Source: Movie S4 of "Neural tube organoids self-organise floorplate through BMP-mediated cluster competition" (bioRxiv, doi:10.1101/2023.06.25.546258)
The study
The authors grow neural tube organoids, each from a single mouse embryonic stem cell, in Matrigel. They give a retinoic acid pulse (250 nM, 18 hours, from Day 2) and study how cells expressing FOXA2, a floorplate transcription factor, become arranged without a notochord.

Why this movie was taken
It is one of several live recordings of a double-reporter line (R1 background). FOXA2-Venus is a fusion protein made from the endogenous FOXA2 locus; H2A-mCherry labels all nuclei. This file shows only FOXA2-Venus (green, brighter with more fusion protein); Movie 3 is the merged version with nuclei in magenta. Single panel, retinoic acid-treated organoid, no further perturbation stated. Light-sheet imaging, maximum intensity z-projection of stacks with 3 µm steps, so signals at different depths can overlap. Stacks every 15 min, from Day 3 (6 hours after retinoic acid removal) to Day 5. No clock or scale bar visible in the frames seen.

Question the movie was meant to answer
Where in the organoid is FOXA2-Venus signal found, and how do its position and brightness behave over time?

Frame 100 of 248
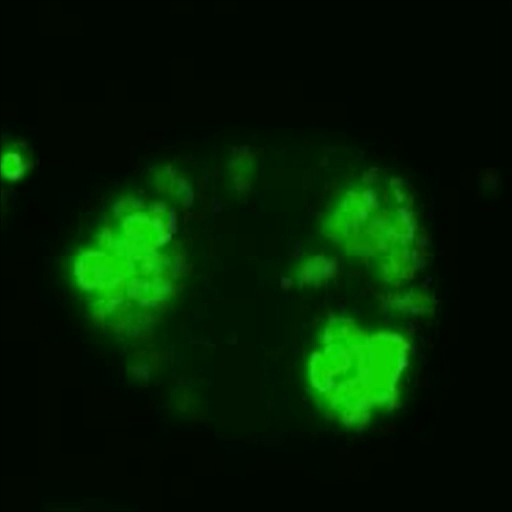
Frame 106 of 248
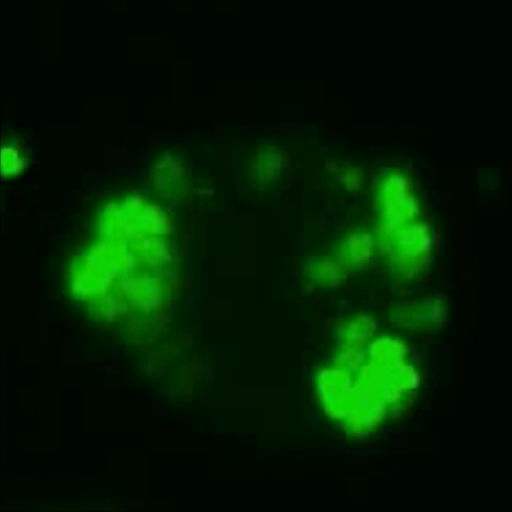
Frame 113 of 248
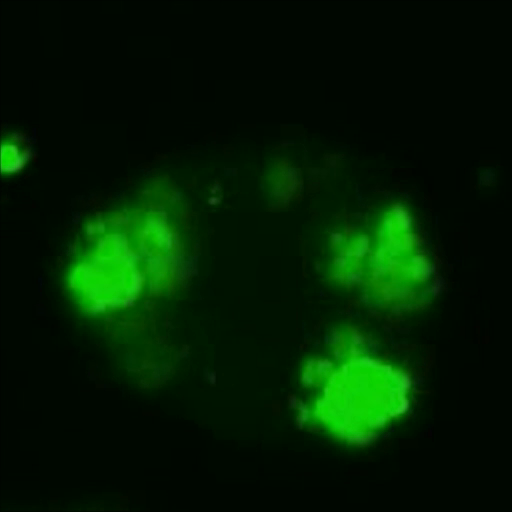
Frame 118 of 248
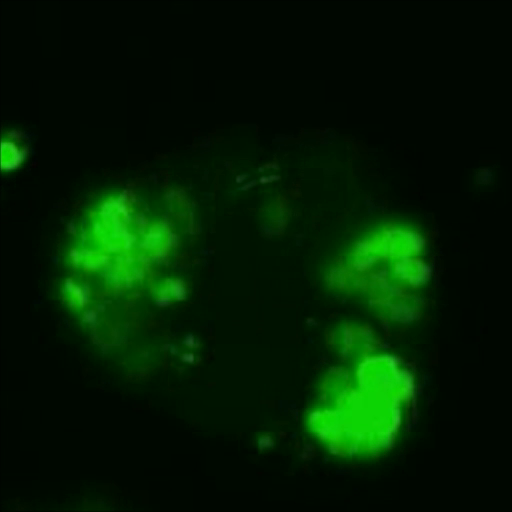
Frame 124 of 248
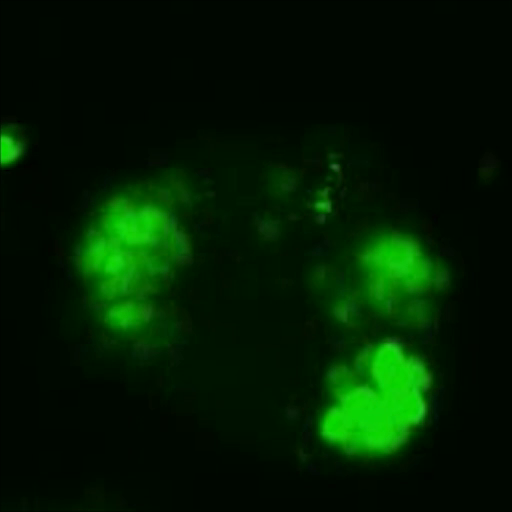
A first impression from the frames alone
A peer-sized FOXA2 cluster is extinguished, and near and far rivals fade on similar schedules. Seen: at frames 92-106 the crescent is as large as the mass and its summed FOXA2-Venus is similar (notes). It then dims to a faint patch by frame 185 and to scattered spots by frame 213. The arc, much closer to the mass in projection, fades over almost the same period, starting only slightly earlier. Notes report that H2A-mCherry persists in both regions. Inference: steeply distance-dependent inhibition from the winner should silence the near arc well before the far crescent. The similar timing fits a fast-spreading or lumen-borne inhibitor, or a shared clock after retinoic acid removal with only one cluster past a maintenance threshold. The second option needs no competition at all. Projection hides true distances.

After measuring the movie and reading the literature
Two FOXA2 clusters fade; third persists, already plotted
In this one organoid two of three groups of FOXA2-making cells lose the protein while a third keeps it; the group nearer the survivor begins to fade somewhat earlier but both finish at about the same time, and the paper already plots these curves.

What cannot be tested comes first. These movies are flat projections without perturbation, and the timing question rests on one near and one far cluster in one organoid. Cause, and dependence on distance, stay untested.

What is seen is clear. Three groups of FOXA2-Venus cells form and two of the three go out. The left crescent peaks at 20.6 h, halves by about 30 h and is only spots by frames 194-214. Nuclear label over it stays level (81, 85, 89) while Venus drops from 193 to about 41, so the tissue is still there and visible. The same holds for the lost patch in Movie 1/2 (Venus 98 to 20, nuclei 89-134). The crescent is a peer of the winner on the display scale (ratio 0.85-0.91), but the winner is clipped most, so equal protein is not shown.

The timing statement stands in its modest form. The nearer arc begins to fall first in 18 of 18 segmentations (0.2-4.8 h) and 9 of 9 disc measurements. The endings coincide: the arc reaches a quarter of its level first in 12 of 18 segmentations but in only 1 of 9 disc measurements. Its projected distance from the winner is 0.57 of the crescent's, but it is also smaller and dimmer, so an early start cannot be assigned to distance.

The inference cannot be settled from this. Both clusters decay with apparent half-lives near 8 h (7-11 h). By my reading of the scale bar they lie about 40 and 70 um from the winner, distances an ordinary secreted protein crosses in far less time (general knowledge, assumed diffusion). Slow protein loss would blur local and organoid-wide inhibition alike. A clock without competition fits poorly with the paper's finding that a cluster is more likely to vanish when another is present, but 14 of 52 lone clusters vanish too, and both-lost outcomes also exceed expectation.

The paper already has the finding. Fig. 2D plots these three clusters in this organoid, with the crescent matching the winner to about 22-23 h and the arc declining from about 17 h. The nearest paper opened is therefore the source itself. What is left is an undiscussed near-versus-far comparison that needs three-dimensional stacks from many organoids. Extinction itself is common: 45% of the 93 scored 2-to-1 organoids show extinction alone, so I score this low.

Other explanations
1) Shared clock after retinoic acid plus a maintenance threshold, no competition: about 20%. For: similar endings; 14 of 52 lone clusters also vanish; 2-to-0 is over-represented (p = 0.00275). Against: organoid-wide variation alone does not predict the 2-to-1 excess; fading is not synchronous in 3 organoids (dim cells in Movie 6 fall from about 16 h, Movie 4 from 17-21 h, Movie 2 from about 22-23 h; hand-set regions).
2) Steeply distance-dependent inhibition blurred by slow protein decay: about 15%. For: near arc starts first in 18 of 18 and 9 of 9 settings. Against: no consistent lead by the end (arc first at 25% in 12 of 18 and 1 of 9); the arc is also smaller and dimmer, so size and distance are confounded.
3) Artefact (bleaching, moving deeper, scatter) as main cause: under 5%. For: clusters blur from about frame 139. Against: nuclear signal stays, mass keeps Venus, and xz views were checked by the authors for overlap.
4) Partial sorting of arc cells into the mass could add to the arc's loss: a few dim nuclei lie between them at frames 104-149, not tracked cell by cell.

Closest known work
Nearest, opened: the source preprint 10.1101/2023.06.25.546258 shows the same organoid and the same three curves; all that is left is an undiscussed comparison of near and far timing, from one pair of clusters. PMC8159931 (opened in part): human neural tube organoids go from scattered to patterned FOXA2, helped by stretch; no timing of rival clusters in the passages read. PMC11501038 (abstract only): modelling of Shh source and floor plate formation. PMC9353482 (abstract only): patterned neuroepithelial organoids. Six searches found no paper relating fade onset to distance from a winning floor plate cluster; the search covers only open PubMed Central titles and abstracts.

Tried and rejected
My first version claimed that the near arc leads at every level; that held for one segmentation only. Fixed discs and brightness-scaled thresholds remove or reverse the late lead, so the claim is narrowed to an earlier start. Lowering the ceiling to 100 or 150 keeps the early start, so clipping alone does not create it; true values above the original ceiling are unrecoverable. Peak order reverses in 3 of 18 settings, all with the ceiling at 100; the largest reversal is 3.2 h. Large boxes were rejected for the arc because they catch fragments and the edge of the mass. First Movie 6 box was invaded by the winner. Movie 2 single-box and ring values differ (90% at 28.75 h versus 23.5-25.25 h), so its onset is uncertain by about 5 h.

